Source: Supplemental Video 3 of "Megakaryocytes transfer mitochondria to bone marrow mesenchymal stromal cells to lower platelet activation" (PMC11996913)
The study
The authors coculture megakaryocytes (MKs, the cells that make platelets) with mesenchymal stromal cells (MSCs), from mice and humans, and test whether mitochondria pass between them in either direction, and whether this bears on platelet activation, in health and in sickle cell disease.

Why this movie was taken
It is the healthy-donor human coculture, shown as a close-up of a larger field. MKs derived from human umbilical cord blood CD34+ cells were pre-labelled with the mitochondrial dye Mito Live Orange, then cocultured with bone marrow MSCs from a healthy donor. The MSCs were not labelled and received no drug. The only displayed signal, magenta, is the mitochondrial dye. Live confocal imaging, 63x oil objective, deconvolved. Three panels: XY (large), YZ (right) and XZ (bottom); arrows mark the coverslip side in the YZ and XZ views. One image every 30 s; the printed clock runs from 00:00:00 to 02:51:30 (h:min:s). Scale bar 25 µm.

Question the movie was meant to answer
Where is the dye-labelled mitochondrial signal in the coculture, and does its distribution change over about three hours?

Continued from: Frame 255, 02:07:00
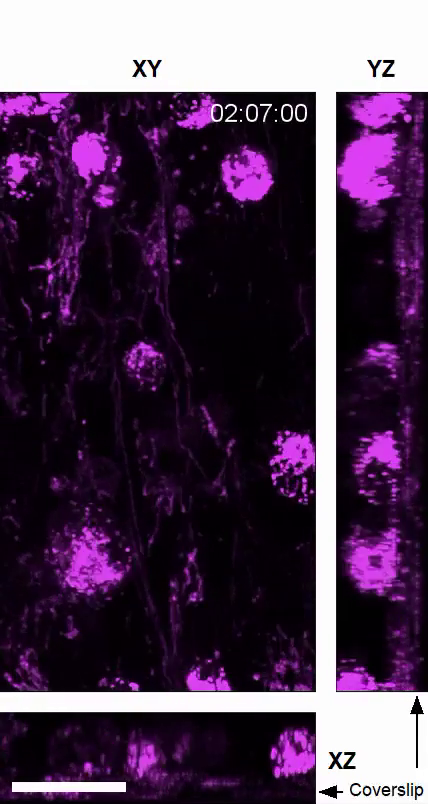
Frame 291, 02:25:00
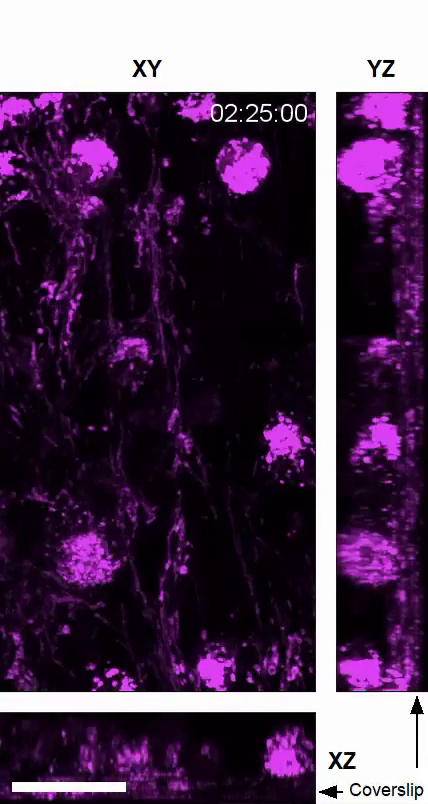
The presumed MSC network keeps gaining dye and reshaping. A denser mesh spreads beneath the upper MKs from about 02:19, the layer near the coverslip strengthens, and a fine thread about 30 µm long becomes visible in a previously dark area between two MKs at the field edge, touching neither. This is best explained by dye accumulating in resident mitochondria or by stained mitochondria moving into the area; MK organelle transfer is possible but not shown.

Beside the MK at the lower edge, rounded bodies about 1.5–2 µm across multiply and stand out brighter than the threads. They could be MK-derived bodies resting on or inside stroma, or swollen resident mitochondria; no MK is seen releasing them.

The compact tangle beyond the larger lower MK lengthens from 02:13, opens into a two-armed loop around 02:16–02:19, then narrows to a strand with a bright swelling. Its earlier shortening was therefore reversible, making lasting fragmentation unlikely. The 70 µm line no longer reads as continuous, fitting several mitochondria aligned end to end.

The smaller lower MK regains its one-sided cap from about 02:19, while the larger one's mitochondria become a dimmer, evenly granular ball. Rotation or rearrangement could do this, and some dye has probably been lost. No organelle visibly crosses into stroma.

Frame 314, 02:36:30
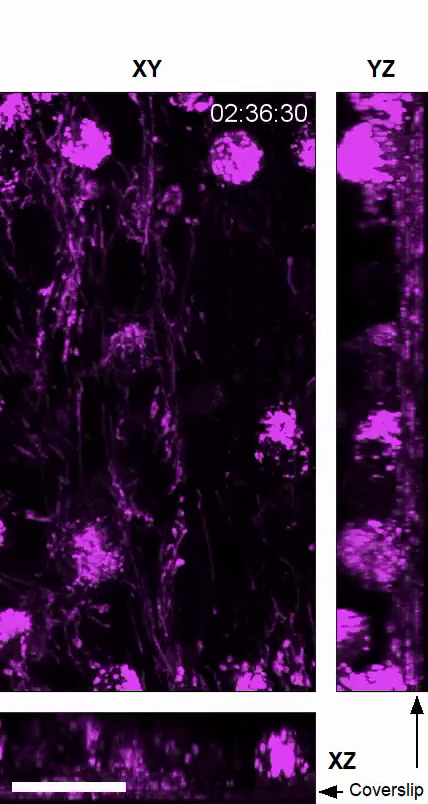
The stained mitochondria in the presumed MSCs keep changing position and shape, and one thread now shows travel along its length. In the dark area between the edge MKs, the thread seen at 02:25 breaks up and fades by 02:31. A similar one, 15–25 µm long, appears roughly 7 µm to the side by 02:32:30, and both its ends then advance about 14 µm in 3.5–4 min. That steady shift of nearly 4 µm/min fits a mitochondrion sliding along microtubules. Nearer the larger lower MK, the two-armed strand narrows and becomes more beaded, through fission, constriction or tilting. Elsewhere, tracks skirt dark ovals roughly 9 by 14 µm, possibly MSC nuclei.

Both lower MKs loosen: the larger one's even ball becomes a dense core with scattered puncta, and the smaller one's cap turns grainy and dimmer. An upper MK briefly exposes a dark compartment, probably its nucleus, as it turns. Another MK drifts past the larger lower one, far from the coverslip, leaving no visible dyed strand. Transfer into stroma still isn't seen.

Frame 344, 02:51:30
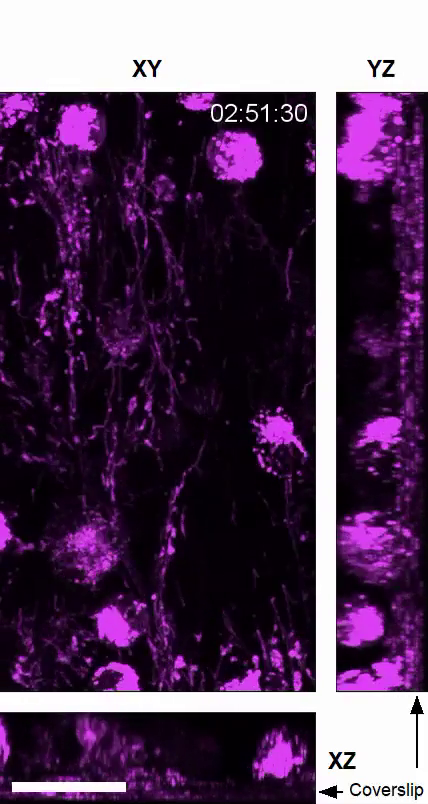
An incoming MK rolls about 20 µm past the larger anchored MK, covering roughly half of that in 2.5 min, then slows beside the stromal track. Its dense mitochondrial cap lies on one side of a dark compartment, probably the nucleus, at 02:39, turns across it by 02:41:30 and reappears as a side crescent by 02:44. This shows how rotation alone can make a cap seem to spread and reform. It leaves no visible dyed strand.

The smaller anchored MK's cap fades to faint, scattered puncta, by turning, dye loss or depolarisation, and the larger one's core becomes more evenly granular.

The presumed MSC mitochondria still remodel: the two-armed strand near the larger anchored MK closes into a bundle whose thin tip angles sideways from 02:46:30.

Dye largely confined to MKs at the start thus ends also in a dynamic, filamentous layer near the coverslip. Resident MSC mitochondria holding leaked dye, or transferred MK mitochondria, could explain this; no organelle was seen crossing.

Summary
Megakaryocytes (MKs) and marrow stromal cells share space here, and only the MKs began with dyed mitochondria. At 00:00:00 nearly all the signal sits in rounded MKs held above a dark coverslip zone. The upper MKs roll, touch and part, so they are loosely attached. The two lower MKs stay closer to the coverslip, but the smaller travels about 35 µm toward the upper group, while the larger moves roughly 10 µm. Between 00:34 and 00:52 two small MKs appear to bud or fragment, releasing dye-bearing bodies. A diffuse haze in elongated areas near the coverslip rises above background by about 00:13–00:20, doubles by 00:41, resolves into strands by 00:48 and into parallel beaded filaments by 01:09. From 01:17 these clearly bend, shift and reorganise as mitochondria in living, spread cells would; these are presumably the unlabelled MSCs. They brighten steadily until 02:51:30, reaching over ten times the starting display level near the coverslip. Over the second half both lower MKs lose brightness, while large upper MKs remain saturated.

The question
The movie clearly answers whether the distribution changes: signal spreads from MKs alone to MKs plus a mitochondria-like layer beneath them. The rise is early, smooth and widespread, rather than in steps at MK contacts. In the full-field view of the same culture (Supplemental Video 4) it occurs across the whole field, and areas with more MKs do not end brighter overall, although stroma right beside MKs is somewhat brighter.

It only partly answers whether MSCs received MK mitochondria. MSC boundaries are unlabelled and no organelle is seen crossing. In other cells, MitoTracker labelled neighbouring neurons' mitochondria within minutes without any mitochondrial transfer (PMC13030966), and mitochondrial dye passed between cells independently of mitochondria (PMC10917768). Dye transfer explains most of this network more simply; some organelle transfer remains possible. The paper's mouse movies use a genetic mitochondrial label, a stronger test.

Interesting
1. Stromal staining begins as a faint diffuse haze, then brightens on many tracks at once, some touching no MK, as the lower MKs dim. This favours dye redistributing into polarised MSC mitochondria, though bleaching or turning could dim MKs. Confidence: moderate. Test with MK-conditioned medium, a transwell, and MKs expressing a mitochondrial fluorescent protein; different-donor mtDNA in sorted MSCs would confirm organelle transfer.

2. Candidate routes for organelles exist. Small MKs shed dye-bearing bodies (00:34–00:52), one of which touches a knob without proven uptake; a 10 µm thread briefly joins a small MK to a stromal track in projection (01:50:30–01:52:30); and bright bodies 1.5–2 µm across gather beside an edge MK after 02:00. Confidence: moderate for release, low for transfer. Test with CD41, annexin V and caspase reporters, plus an MSC membrane label to detect bridges and uptake.

3. MK mitochondria repeatedly form one-sided caps that disperse and reform. The rolling MK at 02:39–02:44 shows that rotation can explain this, but active repositioning could contribute. Confidence: high for the pattern, low for active movement. Test with a DNA dye, fixed surface markers and microtubule inhibition.

